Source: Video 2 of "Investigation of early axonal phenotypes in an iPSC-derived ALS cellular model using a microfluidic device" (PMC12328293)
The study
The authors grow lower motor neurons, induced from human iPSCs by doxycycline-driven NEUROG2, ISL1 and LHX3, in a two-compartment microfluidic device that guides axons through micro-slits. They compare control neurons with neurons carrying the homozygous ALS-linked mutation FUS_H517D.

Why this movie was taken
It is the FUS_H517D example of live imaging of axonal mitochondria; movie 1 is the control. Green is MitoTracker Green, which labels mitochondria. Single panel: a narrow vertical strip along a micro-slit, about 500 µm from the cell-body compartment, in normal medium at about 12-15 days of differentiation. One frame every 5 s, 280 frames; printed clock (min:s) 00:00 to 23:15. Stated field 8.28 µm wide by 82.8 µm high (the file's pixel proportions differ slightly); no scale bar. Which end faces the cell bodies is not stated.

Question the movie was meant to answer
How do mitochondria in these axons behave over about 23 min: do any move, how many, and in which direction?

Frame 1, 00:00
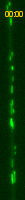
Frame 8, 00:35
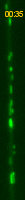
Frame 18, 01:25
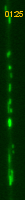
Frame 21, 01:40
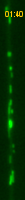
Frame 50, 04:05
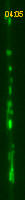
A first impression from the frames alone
The 'docked' residents fall into two groups: one nearly fixed, the other creeping many micrometres toward the label. Seen: rough positions from the sheets show the small resident, mid-strip rod, brightest body and label-end rod ending within about 1 µm of where they began. Over the same time the oblique pair moves about 4 µm toward the label, the bright far-end rod about 5 µm and the thin rod about 6-7 µm. The faint rod moves about 12 µm and passes the neighbouring faint dots. A small body that enters at the far edge around 11:10 also creeps the same way. The notes describe short jostling and do not add up this cumulative motion, about 0.01 µm/s or less. Because fixed and creeping organelles interleave, whole-field drift cannot explain it. Inference: two or more axons may be sliding past each other in the slit (growth, retraction, slack). Alternatively, one resident class may be weakly tethered under a net motor or cytoskeletal pull. A snapshot or a short transport assay would call both groups stationary.

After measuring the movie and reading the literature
Some parked mitochondria creep past their fixed neighbours
In one narrow strip of human motor-neuron axons, six seemingly parked mitochondria crept 2-10 µm the same way over 23 minutes while seven others among them stayed within about 2.3 µm, and the control movie also shows parked mitochondria moving relative to one another, so this is not specific to the ALS mutation.

What cannot be settled comes first: no membrane or cytoskeletal marker exists here, so which mitochondrion belongs to which axon is untested, and there is one movie per genotype.

What is seen is firm. Of 14 tracked residents in the mutant strip, seven stay within about 2.3 µm of their starting point and six creep toward the label by 2-10 µm; one edge body was tracked too briefly. My first tracks used hand-set anchors, so I repeated them without anchors: 11 of 12 bodies agreed, and the brightest body's free track failed by jumping to another object. The four large creepers move 3.5-10 µm and lie among the fixed bodies. Common motion is only about 1 µm, so stage drift cannot produce the difference. The first reader overstated the two largest displacements.

Is there a common carrier? Partly supported. Over frames 60-265, five creepers' velocities correlate when each is referenced to a different fixed body (r 0.36, 10 of 10 pairs positive, p 0.001-0.003). But there is no synchrony in frames 5-85, and it is weak after frame 165, so the result rests mainly on one episode at frames 100-160. One triple spanning about 50 µm holds its spacing to about 2 µm, better than shuffled timing even after allowing for choosing the best of 20 triples. Against a single rigid carrier, only 1 or 2 of 15 creeper pairs keep spacing within 1.2 µm; the faint rod slips and the thin rod joins late.

The control strip also shows relative motion. A pair of rods 45 µm apart keeps its spacing while a pair between them shifts 3-4 µm, though in the control bodies move both ways. On 2 of 2 movies the behaviour is not mutant-specific; rates between genotypes were not compared.

I favour sliding of neighbouring axons or their cytoskeletons, at about 55%; the authors include thin bundles. Separate carriers or weak tethering within one axon remains a serious rival at about 33%. Slow bulk movement of docked mitochondria at 18 µm/h is already published for growing axons (PMC5544698), so only the interleaved setting is new.

The source passages I read describe fast transport, and Figure 8, the one figure of this experiment, marks only fast runs; Supplementary Figures 1-5 do not show mitochondrial motion. Sparse membrane labelling plus bleached tubulin marks would decide the cause.

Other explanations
1. Separately moving or weakly tethered organelles, or microtubule subsets, inside one axon (~33%). For: most creeper pairs change spacing, early motion is unsynchronised, the right-hand dots start late. Against: the frame 100-160 episode is shared by 5 of 5 tested creepers; one triple stays nearly rigid; all six go the same way. A mixture with sliding is plausible.
2. Local stretch or slack within one axon (~9%). For: amounts differ; in the control, upper residents and middle ones converge. Against: in the mutant strip displacement is not monotonic along the axis.
3. Tracking or identity error (~3%). For: one free track failed, overlaps in the central cluster. Against: 11 of 12 free tracks agree with guided ones and kymograph lines are continuous.
4. Stage drift: rejected for the differential motion (common mode ~1 µm), though it contributes to shared jitter (raw r among fixed bodies 0.51).

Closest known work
PMC5544698 (opened, passages), nearest: docked mitochondria and microtubules in chick sensory and Aplysia neurons move slowly in bulk with the growing axon (docked mitochondria 18 ± 6 µm/h, declining away from the growth cone). Same: slow displacement of docked mitochondria at similar speed. Differs: growing neurites tracked up to the growth cone; the passages read show no interleaved fixed and creeping groups.
PMC3823856 (opened, passages): docked mitochondria as cytoskeleton markers in Drosophila, elongation and stretching 1-50 µm/h. Same principle, other system.
PMC5478281 (opened, keyword search only): axon zippering; no passage on longitudinal sliding found.
PMC11524947 (not opened, abstract opening only): bulk flow of docked organelles in several species.
Left as new: interleaved fixed and creeping residents in one thin strip of hiPSC motor axons, 2 of 2 movies. Searches cover open-access titles and abstracts only.

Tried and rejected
Stage drift. Duplicate frames (none). Lateral jump at frame 258 as cause (lateral, late). Anchor bias in my guided tracks: tested by anchor-free tracking, 11 of 12 mutant bodies agree, the brightest body fails. Synchrony throughout: rejected for frames 5-85, weak after 165. One rigid creeping group: rejected, 1-2 of 15 pairs. Lane assignment: inconclusive. Mutant specificity: control also shows relative motion. Matching Figure 8B to this movie: no convincing match.

